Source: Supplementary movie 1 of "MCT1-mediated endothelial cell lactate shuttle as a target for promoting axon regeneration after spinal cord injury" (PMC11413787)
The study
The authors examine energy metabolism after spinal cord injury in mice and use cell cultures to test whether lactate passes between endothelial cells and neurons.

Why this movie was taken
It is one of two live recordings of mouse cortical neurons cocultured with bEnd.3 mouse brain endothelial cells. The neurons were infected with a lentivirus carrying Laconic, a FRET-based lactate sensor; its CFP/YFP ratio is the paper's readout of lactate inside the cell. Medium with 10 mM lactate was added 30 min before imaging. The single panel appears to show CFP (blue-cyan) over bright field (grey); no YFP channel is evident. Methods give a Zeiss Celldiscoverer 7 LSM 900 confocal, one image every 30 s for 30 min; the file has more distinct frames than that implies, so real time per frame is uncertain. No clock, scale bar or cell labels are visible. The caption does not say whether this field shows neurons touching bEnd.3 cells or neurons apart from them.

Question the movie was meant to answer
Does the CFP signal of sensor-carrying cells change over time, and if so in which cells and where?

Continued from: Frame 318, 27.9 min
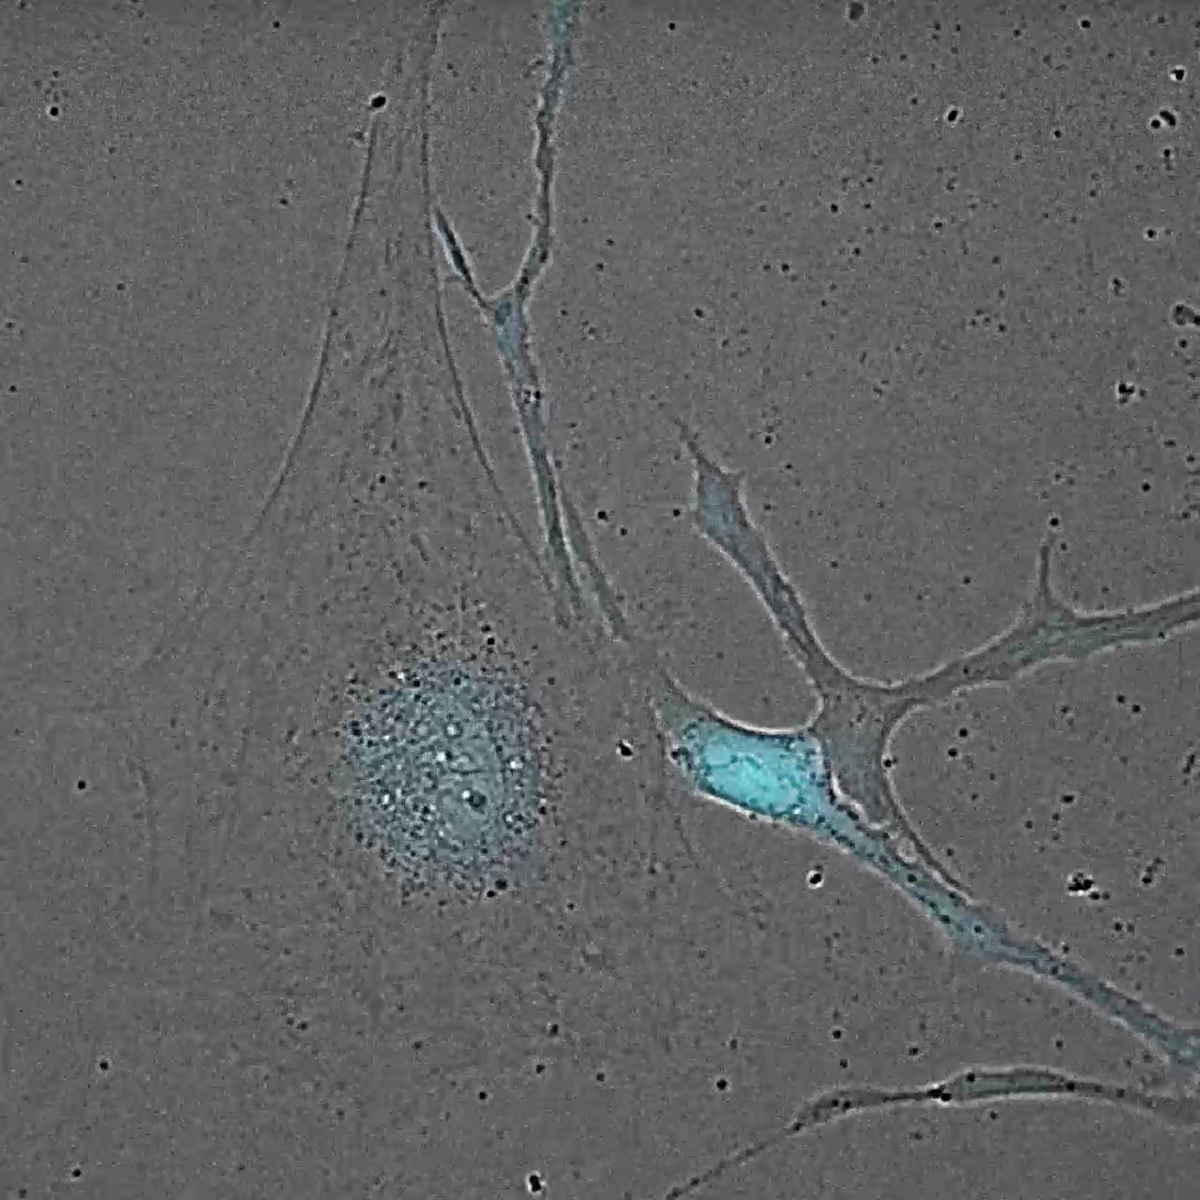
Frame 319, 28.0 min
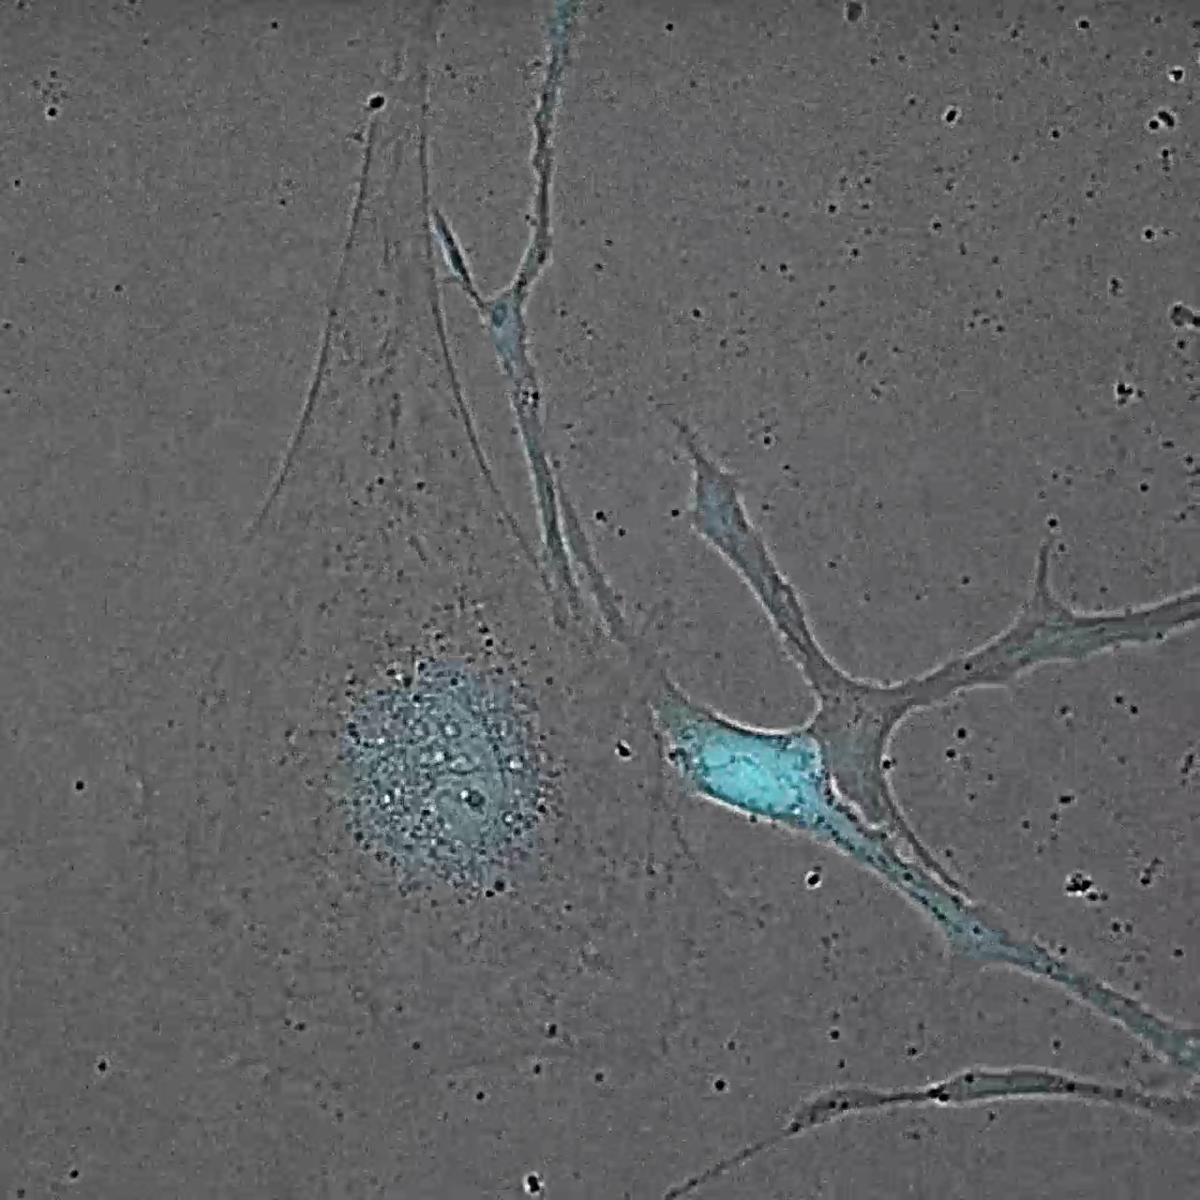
The cells keep their outlines over about half a minute. The CFP-bright cell keeps its veil, its contact with the branched cell and its tapering process. Its tiny displacement is shared by loose particles on the substrate, so it is drift of the field rather than crawling. Faint sensor signal persists to the veil's leading corner in this fresh exposure, which supports soluble Laconic occupying that thin cytosol.

The flat cell keeps its probable nucleus and its larger pale vesicles in place, while the small granules around them are partly rearranged, as in earlier half-minutes. Fine texture in its outer margin softens along with the cell-free background, so this is image processing rather than loss of actin fibres or mitochondria.

CFP makes no visible step in the soma, process or flat cell. Half a minute of the slow climb seen so far would amount to only about 1%, so this neither supports nor contradicts a changing lactate pool, and it adds no evidence for transfer between cells.

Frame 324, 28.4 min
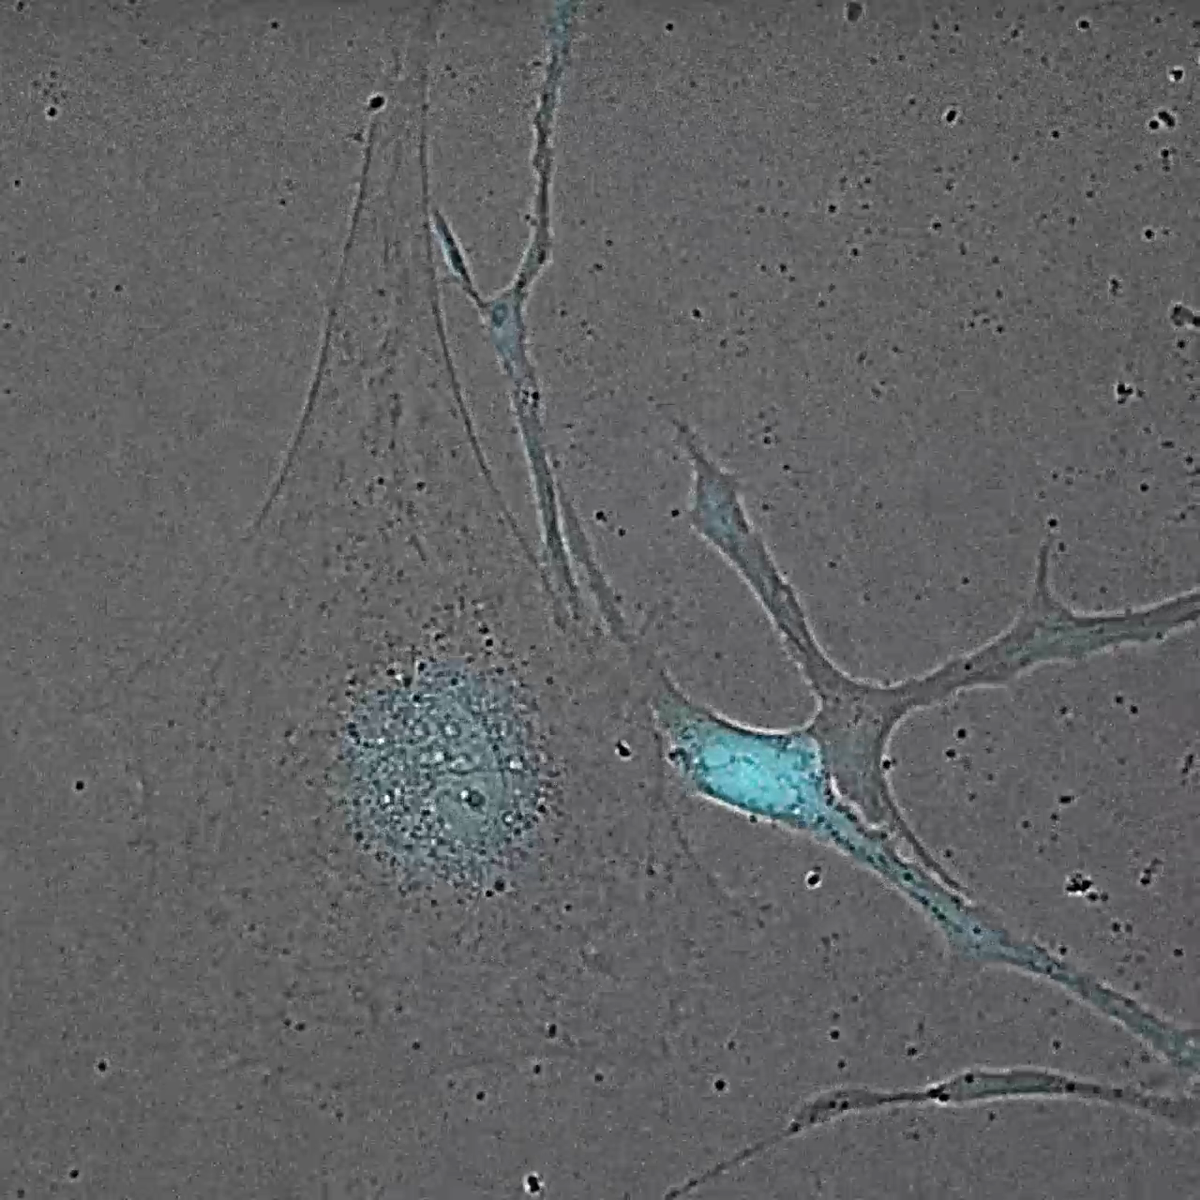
The cells are shown in one repeated exposure here, so their unchanged shapes say nothing about whether protrusion or organelle transport has stopped. The slightly more even CFP across the soma within this exposure is the video settling, not a change in lactate.

The exposure does show how the sensor is distributed. CFP is strongest over an oval part of the soma bounded by the dark curved line and its granules, weaker in the shoulder and tapering process, and faint in the veil. In HEK293 cells Laconic is mostly excluded from the nucleus (PMC3582500), so if the oval marks a nucleus, its brightness probably comes from cytosol above and below it. Otherwise the oval is simply the thickest cytosol. Neither reading needs a lactate difference within the cell, because so small a molecule should spread through connected cytosol.

Nothing here indicates lactate passing between the cells, although CFP without YFP cannot rule out a small exchange.

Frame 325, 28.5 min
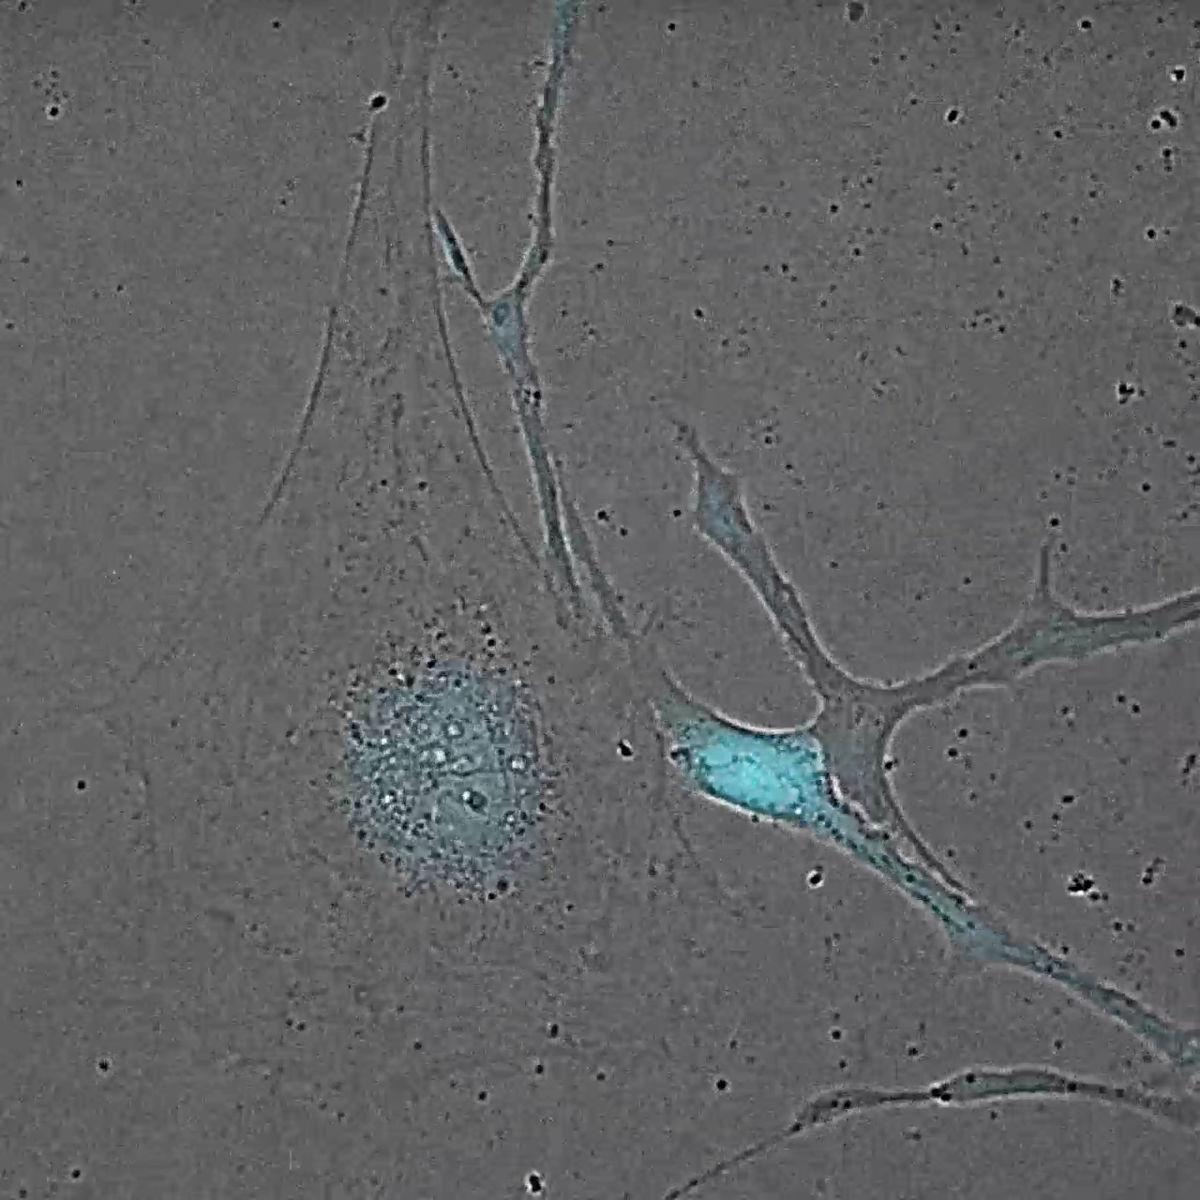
The cells keep their shapes over about half a minute, although their labels lie close together. The CFP-bright cell keeps its filled shoulder, faintly labelled veil, contact with the branched cell and extended tapering process. Its slight displacement is shared by loose particles on the substrate, so the field drifted and the cell did not crawl. Granules at the base of the veil look a little more merged, but this is too small to show vesicles or mitochondria moving.

The flat cell holds its probable nucleus and the dark body within it. Its small surrounding granules continue to change places, so transport goes on in a cell whose outline is nearly still.

CFP shows no visible step in the soma, process, veil or flat cell. Over half a minute this says little about lactate metabolism: transporter uptake and lactate dehydrogenase consumption could be balanced, or a slow change could be too small for CFP alone to reveal.

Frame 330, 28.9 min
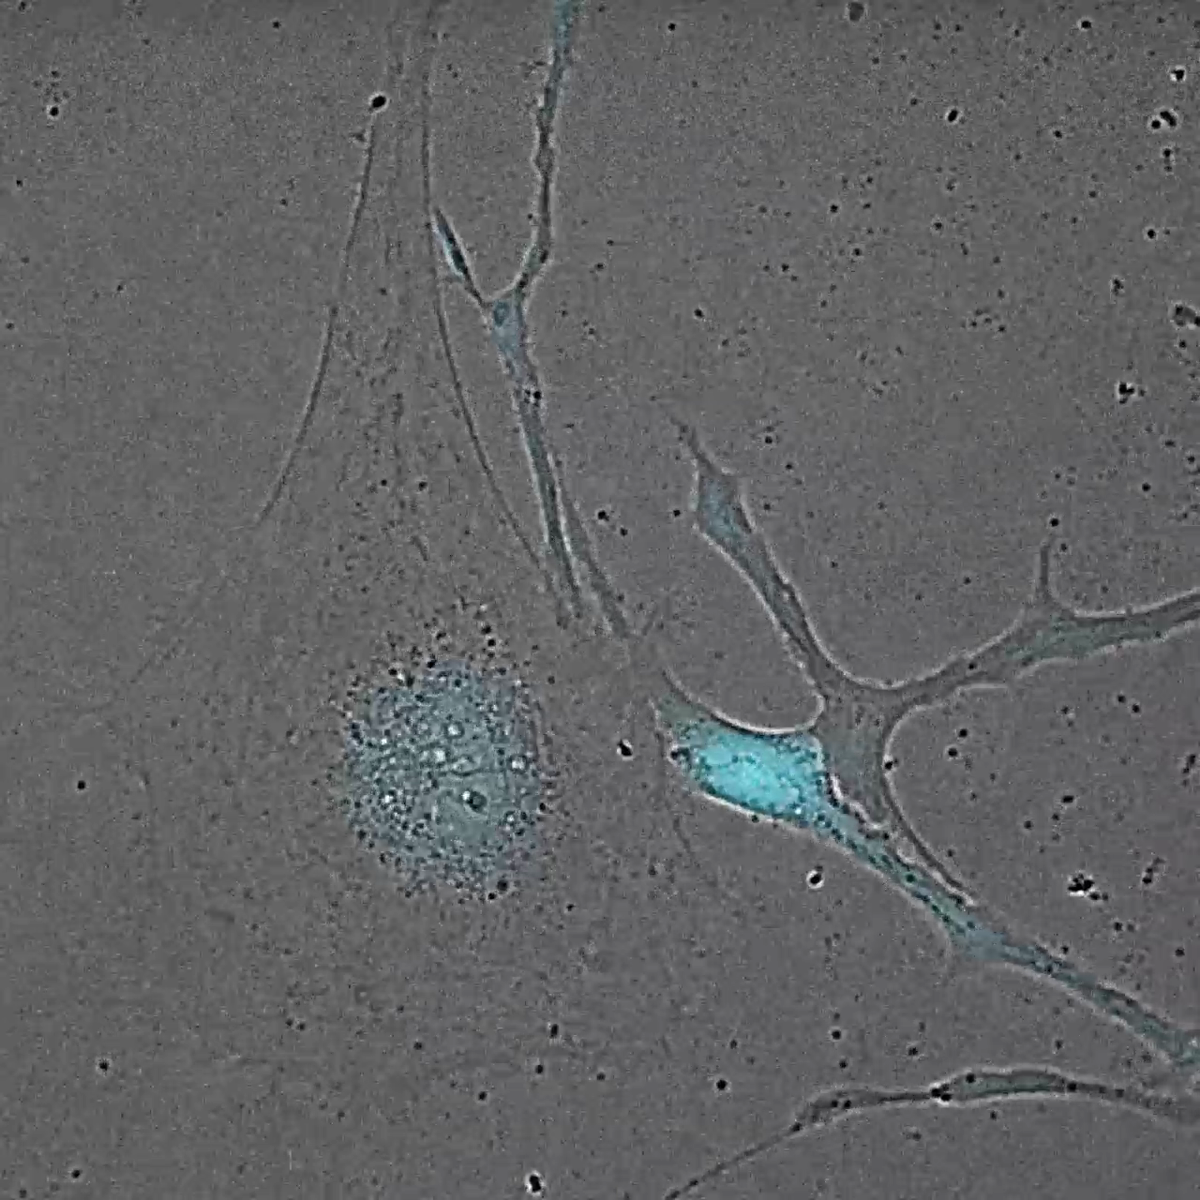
The cells are frozen in this interval because its frames repeat one exposure. The CFP-bright cell's veil, contact and process, and every granule in both cells, hold their places for that reason, and not because transport along microtubules has stopped.

The slow climb of CFP in the soma has by now reached about 1.75 times its starting level. For comparison, full lactate binding changed Laconic's donor-to-acceptor ratio by about 19% in solution, and about twice that in HEK293 cells (PMC3582500). If the display is roughly linear, lactate binding alone could not produce a donor gain this large, so something else probably contributes: a deeper soma, contrast settings, or bleaching of the acceptor, which would also release CFP emission. This is a guess until YFP is seen.

No signal passes between cells.

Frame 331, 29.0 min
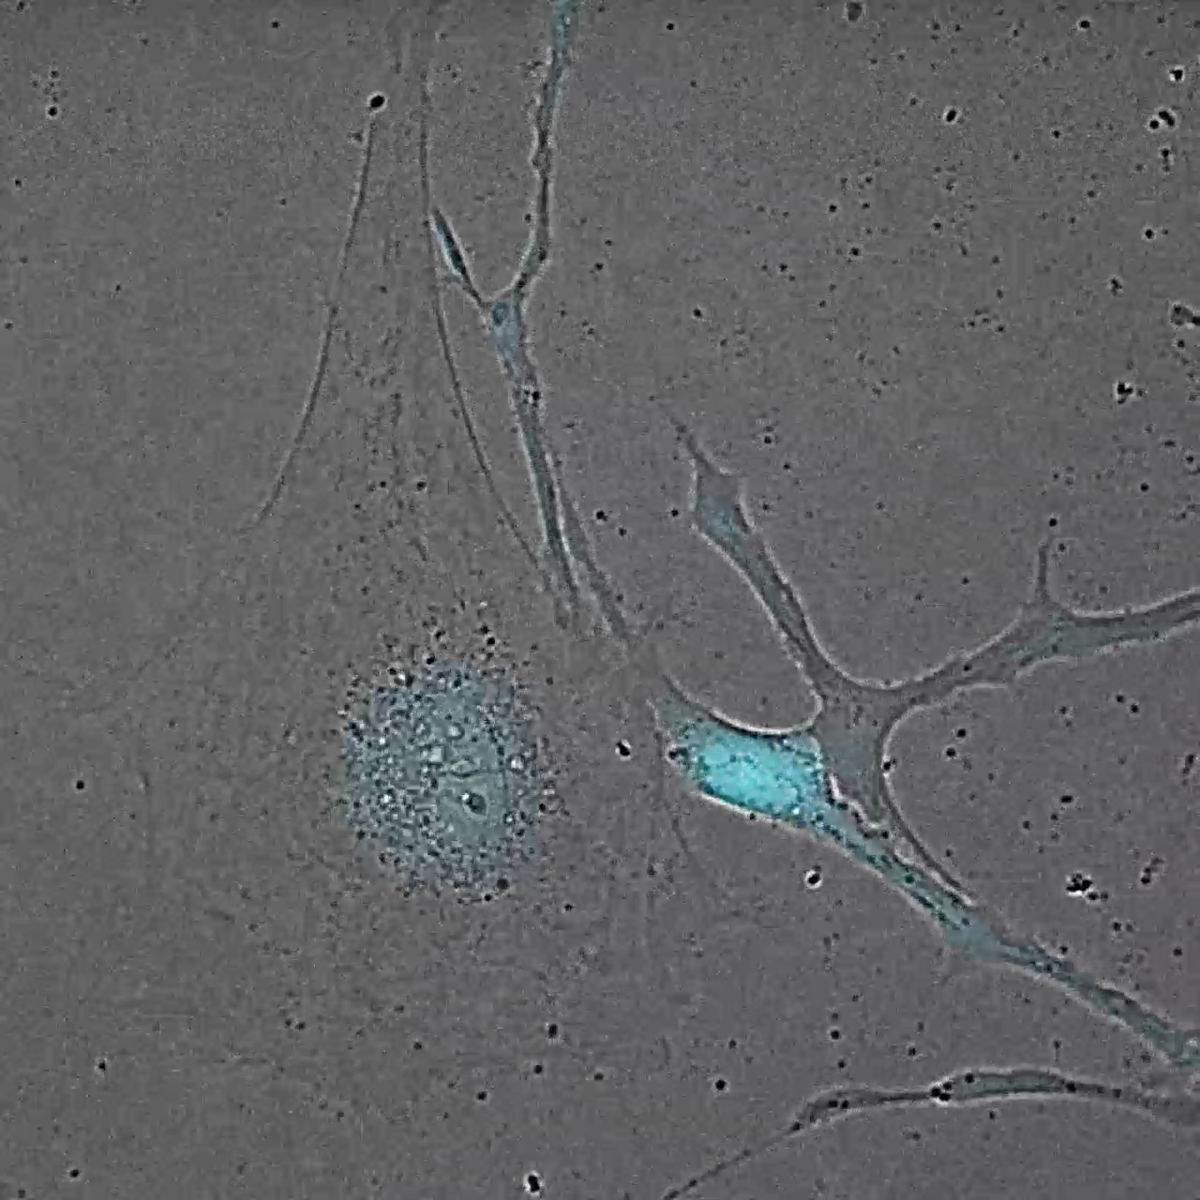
The cells keep their shapes and contacts over about half a minute. The CFP-bright cell's veil, shoulder and tapering process hold their outlines, and its slight displacement is shared by loose particles on the substrate, so the field drifted and the cell did not crawl.

Inside its soma, the dark curved line is less continuous and the granules near the shoulder stand out more. Vesicles or mitochondria may have shifted slightly, but this line has faded and returned before. The flat cell's small granules also rearrange around its fixed nucleus, so this fresh exposure confirms that organelle traffic continues in that cell.

CFP looks a little more even in the soma, without a visible step in the connected process or veil. Their signal is too dim to follow a change of about 1%, so this gives no convincing sign either for or against lactate entry, and none of transfer.

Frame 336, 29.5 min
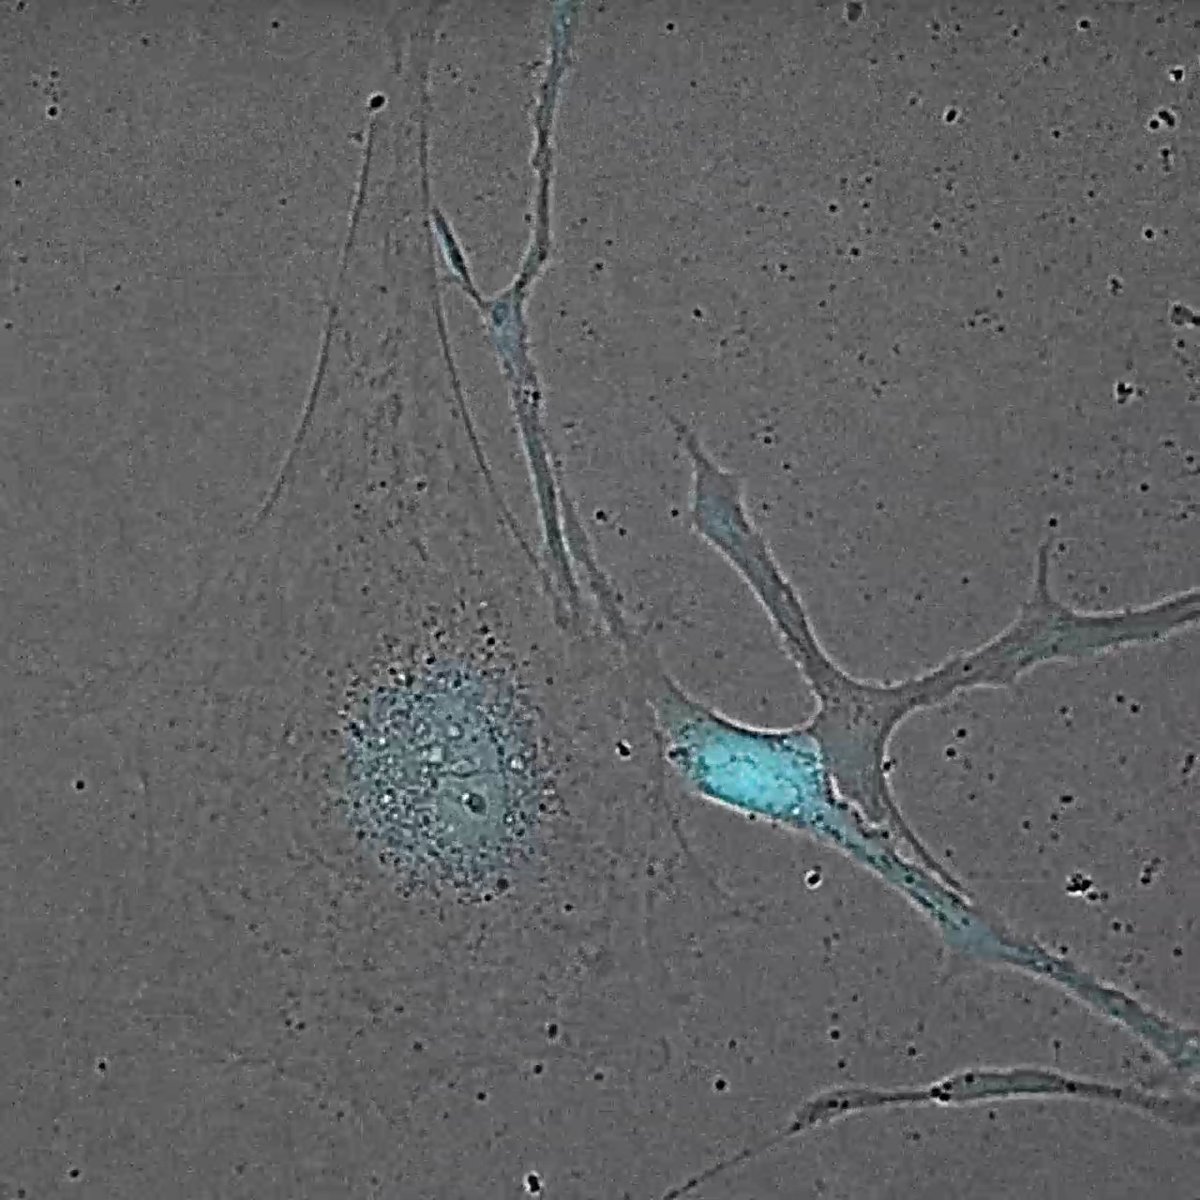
The cells appear motionless only because these frames repeat one exposure; no biological time passes although the labels span half a minute. The CFP-bright cell's veil, contact and extended process, and the flat cell's granules, nucleus and nucleolus, are the same picture throughout, so this says nothing about whether protrusion or organelle transport has slowed.

CFP in the soma looks marginally more even, which is the video settling within the exposure rather than a lactate change. This stretch therefore cannot count as a separate observation of a stable lactate pool or a saturated sensor, and it shows no signal passing between cells.

